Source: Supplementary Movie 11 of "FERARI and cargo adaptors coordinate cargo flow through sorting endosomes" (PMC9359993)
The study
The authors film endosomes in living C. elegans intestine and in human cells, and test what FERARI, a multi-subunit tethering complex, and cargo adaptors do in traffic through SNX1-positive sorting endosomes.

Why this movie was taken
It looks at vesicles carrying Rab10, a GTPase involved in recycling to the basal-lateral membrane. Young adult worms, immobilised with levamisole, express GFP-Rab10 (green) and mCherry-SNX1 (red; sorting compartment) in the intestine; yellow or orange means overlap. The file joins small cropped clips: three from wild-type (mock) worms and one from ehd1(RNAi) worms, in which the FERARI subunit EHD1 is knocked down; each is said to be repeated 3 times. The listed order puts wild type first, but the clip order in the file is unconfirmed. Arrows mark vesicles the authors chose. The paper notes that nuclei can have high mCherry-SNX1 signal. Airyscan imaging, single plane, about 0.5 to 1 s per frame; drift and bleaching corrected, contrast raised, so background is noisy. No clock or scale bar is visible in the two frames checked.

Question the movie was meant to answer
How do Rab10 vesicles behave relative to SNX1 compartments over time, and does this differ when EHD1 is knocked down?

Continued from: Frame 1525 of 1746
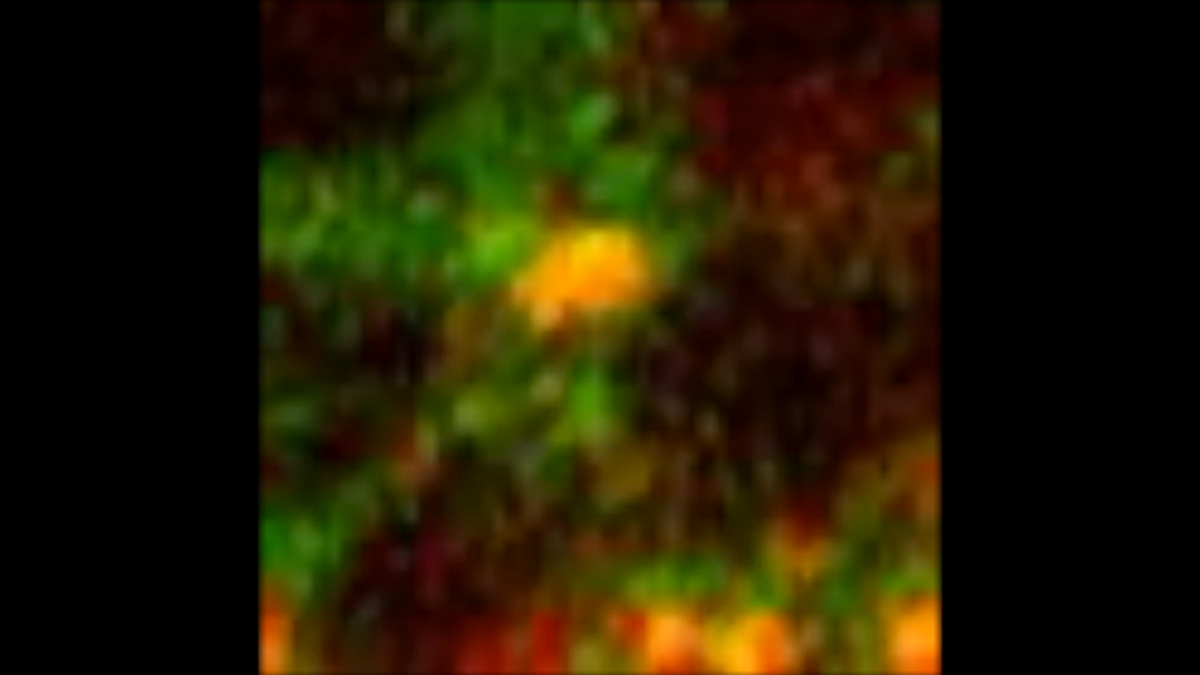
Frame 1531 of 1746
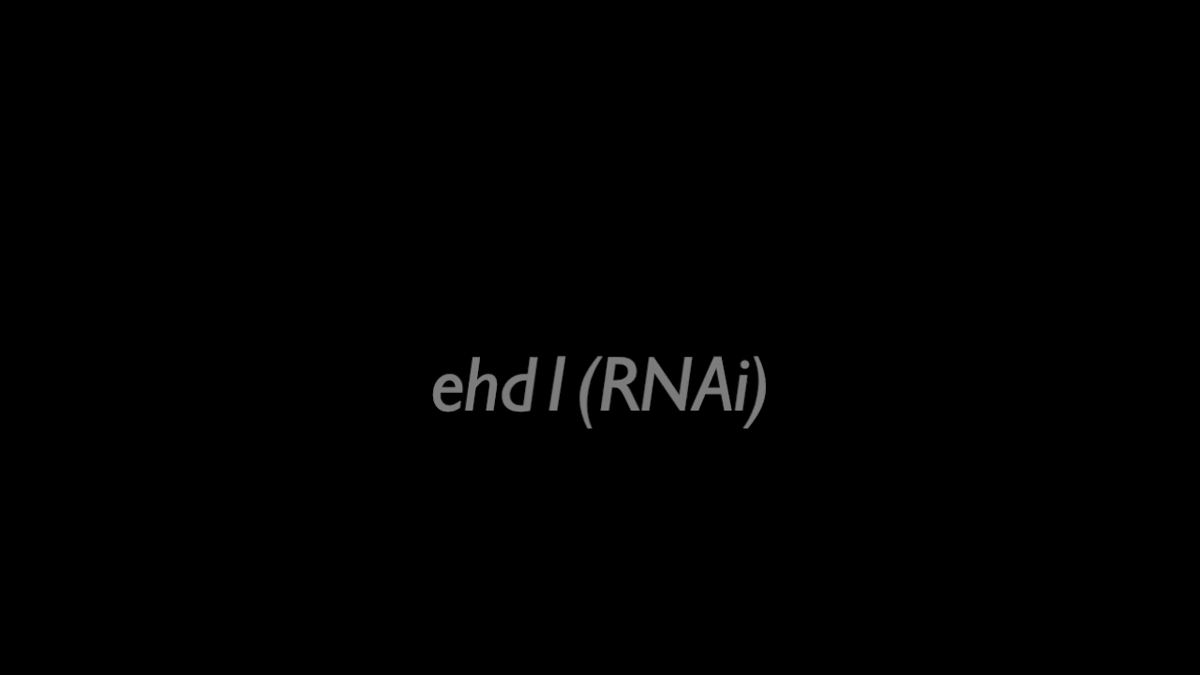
No cell is in view, but the title card announces the ehd1(RNAi) worm, so the next clip should show sorting endosomes short of EHD1. In the three wild-type cells before it, Rab10 carriers met SNX1 compartments, mixed only partly and separated again, while large compartments stayed double-positive.

If EHD1 pinches the connection after brief fusion, its loss should leave Rab10 vesicles attached longer, or drawn out and sharing more SNX1. If EHD1 matters mainly for FERARI's tethering, contacts should instead become rarer, shorter or looser; for Rab5 vesicles the same authors describe little to no tethering in such worms. In other worm work, loss of RME-1, the worm EHD protein, enlarged intestinal recycling endosomes (PMC12507027), so altered compartment size could also change contacts indirectly. RNAi may leave some EHD1, and one selected clip can illustrate a difference but not measure it.

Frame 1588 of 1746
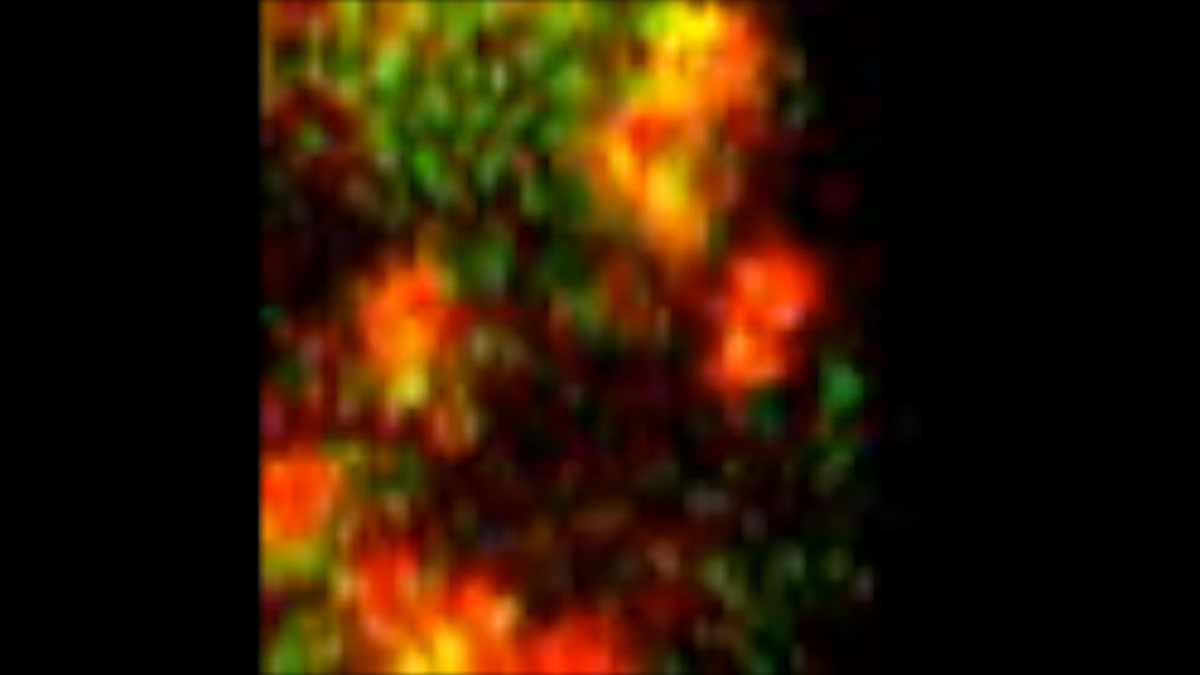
In this EHD1-depleted intestinal cell, Rab10 and SNX1 share several large bodies, but this does not set it apart from wild type. An elongated, lobed cluster is strongly double-positive, with an SNX1-rich pocket inside it, and a separate SNX1 body mixes with Rab10 toward one tip. Either could hold a stalled carrier or a Rab10 domain that has not detached. However, the large bodies of the first wild-type cell looked at least as mixed, the third held a mixed compartment too, and gut-granule autofluorescence could add to both channels.

Not all SNX1 membrane is engaged: a two-lobed body nearby carries little Rab10, with a small Rab10 vesicle a short distance away. Fine Rab10 puncta still fill part of the cytoplasm, so the cell has not lost its free carriers, which argues against complete trapping. This single moment gives no dwell time; the test is whether contacts now last longer or shorter.

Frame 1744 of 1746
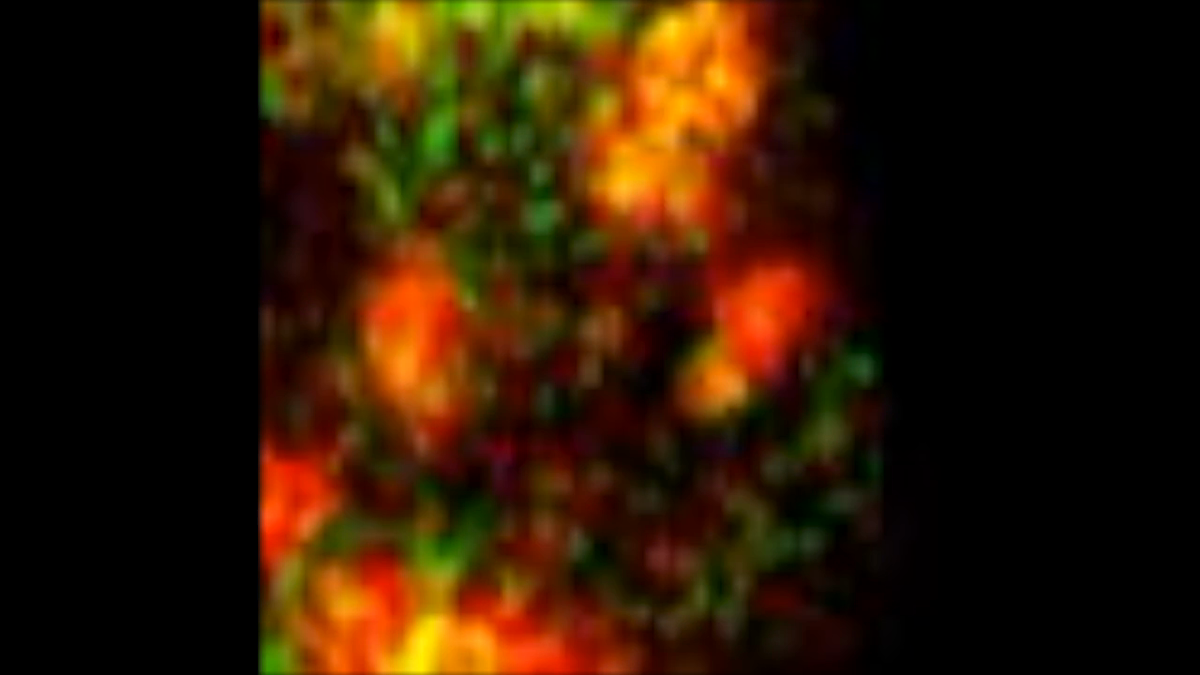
The EHD1-depleted intestinal cell lets a Rab10 carrier touch SNX1 membrane only fleetingly, which fits weak or failed tethering better than trapping. A compact, almost SNX1-free vesicle appears in the gap between the mixed cluster and the two-lobed SNX1 body, beside a faint, small SNX1 spot. It dims and looks mixed there for one image, then is compact and nearly SNX1-free again. After about four consecutive images in all (roughly 2-4 s if each is one exposure) it is gone, while the faint spot remains. A weaker Rab10 spot then shows for a few images farther off; it could be the same carrier moving on, but the link was not seen.

This is shorter than the roughly eight, ten and fifteen images of contact in the wild-type cells, so my prediction of longer attachment is not supported. One vesicle cannot prove a shortening, because loss from the focal plane would also cut its visit short. A small double-positive lobe on the two-lobed body, present now, also appears before the vesicle arrives, so it was probably not delivered by it. The larger mixed bodies persist, as they did in wild type. The clip is played through three times, so these are one set of events.

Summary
Intestinal cells return internalised proteins to their surface through SNX1-positive sorting endosomes, and Rab10 marks carriers serving the basal-lateral route. With no clock, times are frame numbers, and seconds assume each displayed image is one exposure of 0.5 to 1 s. In the first wild-type cell (211–412), a Rab10 vesicle sat at a mixed sorting compartment for about eight images (220–241), then pulled away and faded. In the second (475–1090), a carrier reached a weak SNX1 patch, stayed about ten images while its SNX1 share nearly doubled, and left almost SNX1-free (by 547). It then crossed to the border of a strong SNX1 region, probably a nucleus, joined Rab10 membrane there (562) and later loosened. In the third (1153–1525), a carrier slid along a large mixed compartment, met a small SNX1 body for about fifteen images, took up SNX1, shed it and faded. In the EHD1-depleted cell (1588–1744), a compact Rab10 vesicle lay beside a faint SNX1 spot for about four images (1609–1618) and was gone. Each clip is played three times, so these are four main encounters.

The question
The movie answers partly. In all three wild-type cells, Rab10 carriers meet SNX1 compartments for seconds, mix only partly and separate again. The first and second clips show this best, because the carrier can be followed away while the SNX1 compartment stays. The third is less clear, since its SNX1 body vanished. After EHD1 knockdown the one arrowed visit was shorter than any in wild type (about 2–4 s against about 4–15 s), with no lasting attachment. That leans toward weaker tethering, as the authors describe for Rab5 vesicles, and away from carriers stuck for lack of pinching. It is a single vesicle in a single plane, so focal drift could explain it, and residual EHD1 is possible. Large mixed bodies are not evidence for delayed pinching, because the first wild-type cell has them too.

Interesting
First, one carrier can visit two sites in succession: the second wild-type carrier left the weak patch and reached the strong region's border (547–562), and the third rode past a large compartment without gaining SNX1 before mixing with a small body (1153–1216). Contact alone may not bring exchange. Confidence is moderate for the paths and low for the selectivity. Fast volumetric imaging with a recycling cargo would test it.

Second, SNX1 compartments responded differently to visitors: the weak patch persisted (475–676), while the small body became indistinct (1153–1276). Some may lose their SNX1 coat or be consumed during exchange. Confidence is low to moderate, since focus could explain it. Tracking SNX1 with a second membrane marker in 3D would separate coat loss from drift.

Third, the knockdown contact was the shortest, and a small double-positive lobe on a neighbouring SNX1 body came and went without needing that vesicle (seen before it, at 1594, and after it, at 1636). Confidence in a real shortening is low. Dwell times from many vesicles, with a separation mutant of EHD1 that keeps FERARI assembled but cannot pinch, would tell tethering from fission; untagged worms would exclude gut-granule autofluorescence.

